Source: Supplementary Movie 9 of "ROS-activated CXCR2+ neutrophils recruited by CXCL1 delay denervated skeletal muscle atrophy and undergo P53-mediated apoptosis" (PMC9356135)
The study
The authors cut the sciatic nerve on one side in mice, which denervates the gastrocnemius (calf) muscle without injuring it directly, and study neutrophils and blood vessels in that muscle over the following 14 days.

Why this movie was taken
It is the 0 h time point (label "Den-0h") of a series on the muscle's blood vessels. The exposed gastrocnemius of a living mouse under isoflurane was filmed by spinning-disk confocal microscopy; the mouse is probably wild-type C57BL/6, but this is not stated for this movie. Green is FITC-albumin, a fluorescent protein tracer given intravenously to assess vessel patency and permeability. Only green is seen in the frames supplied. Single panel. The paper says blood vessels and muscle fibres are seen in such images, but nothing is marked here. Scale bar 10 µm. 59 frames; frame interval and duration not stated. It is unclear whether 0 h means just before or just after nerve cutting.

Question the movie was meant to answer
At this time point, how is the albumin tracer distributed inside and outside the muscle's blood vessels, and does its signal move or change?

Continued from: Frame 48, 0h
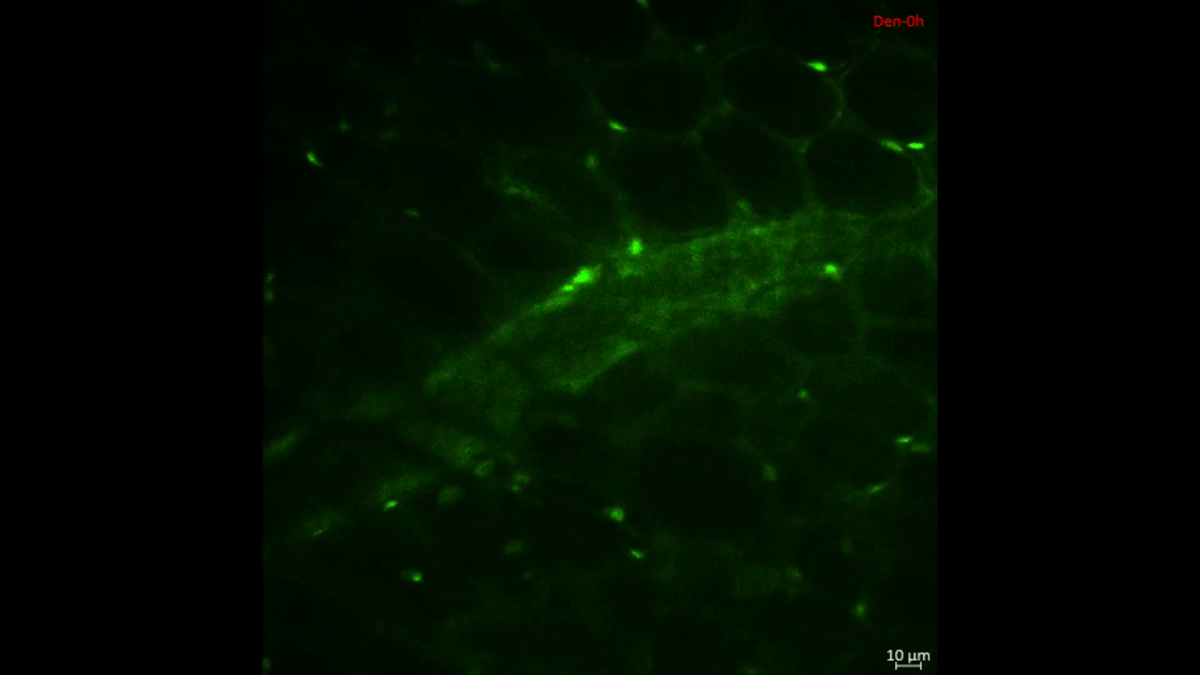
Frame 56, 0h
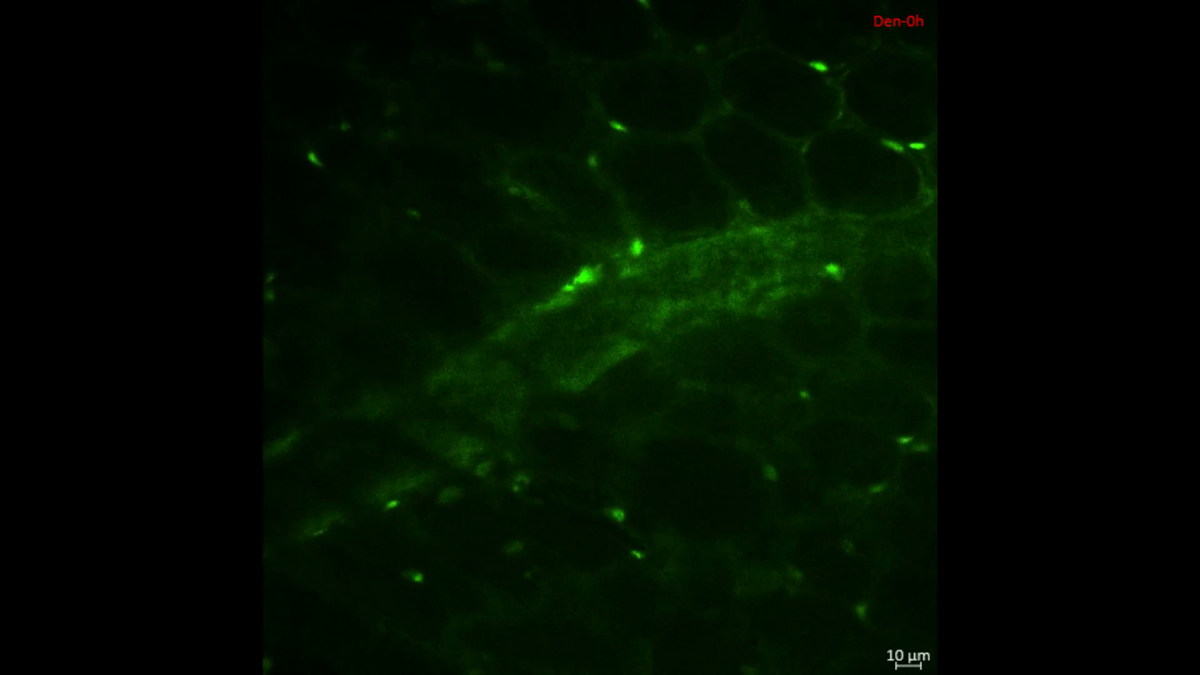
Blood keeps moving along the probable venule, streaks in the core and lower side matching best when shifted about 35 µm per frame toward the tapering end. Its middle dims by several percent and recovers, and the lower strands regroup into short streaks, without the borders moving.

Near the far bright profile, a dark body of about 5 by 3 µm appears over a bright streak at the lower margin, stays in one place for several frames while the streaks run past, and is gone by the end, when the streak is bright again. A tracer-excluding blood cell held briefly at the wall would look like this, as the similar body at the upper edge did; local change of the wall's shape is possible, and the cell type cannot be told.

The capillaries keep their albumin and the fibres still exclude it, with no halo at any fibre corner. Their profiles end about 0.4 µm from where they began, spacing kept. Rapid leak is therefore not seen, but slow albumin exchange would be undetectable over such intervals.

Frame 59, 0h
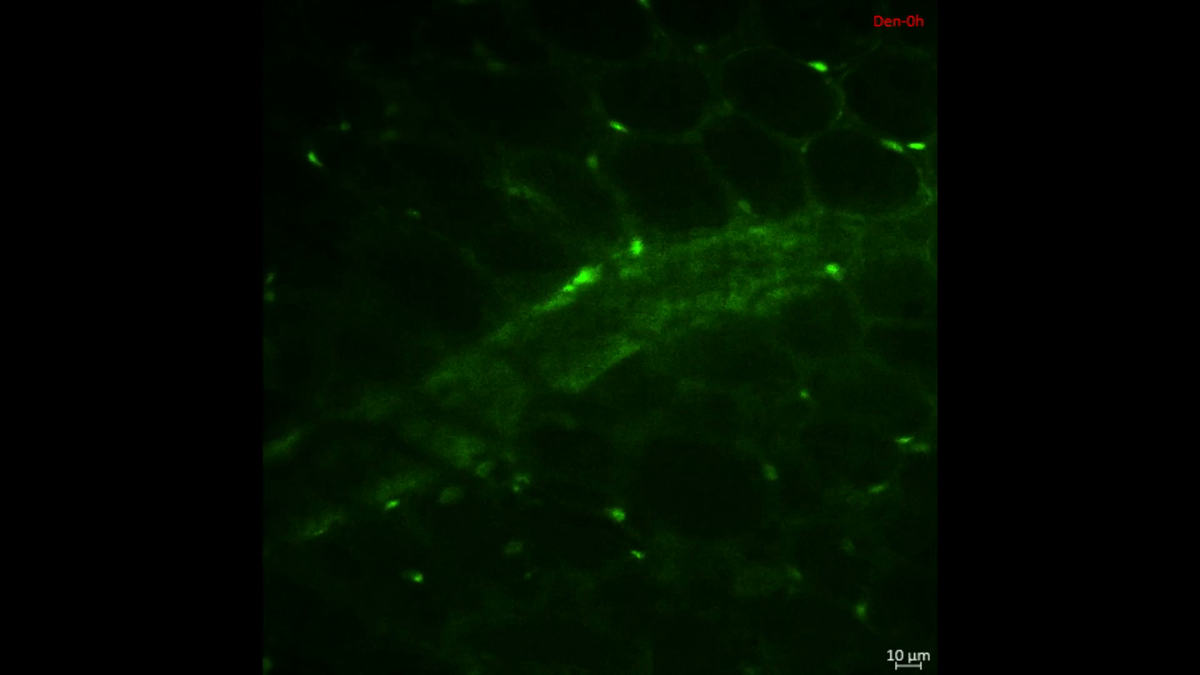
The capillaries still hold their albumin and the fibres still exclude it, so this last interval ends the baseline without a sign of rapid leak. The muscle shifts by about 0.3 µm and returns.

The probable venule's contents rearrange once more between fixed borders: the ring-like detail near its lower edge is uncovered at its usual place and veiled again, streaks regroup along the length round a darker lane, and the middle dims by several percent. The patch beside the rounded fibre keeps its straight lower edge. Direction is unclear in these few steps, but they continue the pattern of streaks carried toward the tapering end seen in most earlier intervals.

The vessel is therefore patent and flowing at this time point. Its dimness relative to the capillaries is no obstacle, since red cells occupy much of the lumen and shade the plasma. In the capillaries, steady filling shows plasma but not its movement. Slow albumin exchange would go undetected.

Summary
Capillaries carry plasma alongside the muscle fibres, and their endothelium holds back most albumin, so FITC-albumin fills lumens and escapes only slowly. All frames carry the label Den-0h; the frame interval is unknown, so order and distance per frame can be given but not speed. From first to last frame, capillary profiles at the fibre corners stay filled, most varying by only a few percent, without halos, and the fibres, about 40–50 µm across, exclude albumin. The muscle shifts rigidly by about 0.3–0.4 µm roughly every fourth frame, probably with breathing.

The broad band between fibre groups, about 30 µm wide, is most probably a venule carrying blood. Its streaks are carried from the far end toward the tapering end, about 40 µm per frame in the core and lower side and about 20 µm along the upper side, while the muscle around it shows no such transport. From the middle of the movie's first half, a plasma-rich stretch enters at the far end, fills the upstream two-thirds, then lights up the tapering end and fades. Red cells, which exclude albumin, displace and shade the plasma and so make the pattern. Nothing here shows an effect of denervation.

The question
Albumin is brightest in small capillary profiles and in a segment on the venule's edge, weaker in the venule, faint between some fibres and absent from fibre interiors. This distribution is the same at start and end. The signal does move: inside the venule it travels in one direction, so this vessel is patent and flowing. No front spreads from any vessel, so rapid leak is not seen. Faint signal between fibres rises by only about 4–5%, and the venule brightens by a similar amount, so this is not evidence of leak. Flow in the capillaries, slow leak, and whether the interstitial signal is albumin or autofluorescence remain open.

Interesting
The broad vessel carries blood toward its tapering end, and a similarly wide, dim-lumened vessel in the 3 h movie also shows streaks moving along its axis. Confidence in flow is high, in venule rather than arteriole moderate, since neither smooth muscle nor branching direction is shown. A smooth-muscle actin reporter, and frames timed fast enough to follow single labelled red cells, would settle type and speed.

Twice, a dark body of about 5–6 by 3–4 µm sits at the venule's margin for several frames while streaks run past, then vanishes. Blood cells held briefly at the wall are a guess; confidence is low. Labelling neutrophils and red cells would identify them.

Bright capillary profiles are unevenly distributed. Depth and vessel angle may explain this, since in resting rat spinotrapezius muscle about 87% of capillaries carry flowing red cells (PMC8087980). A z-stack comparing FITC-albumin with lectin or CD31 would test it. One weakly filled capillary below the venule dims whenever the muscle shifts, which makes tilt through the plane, rather than intermittent red cells, the likely cause.

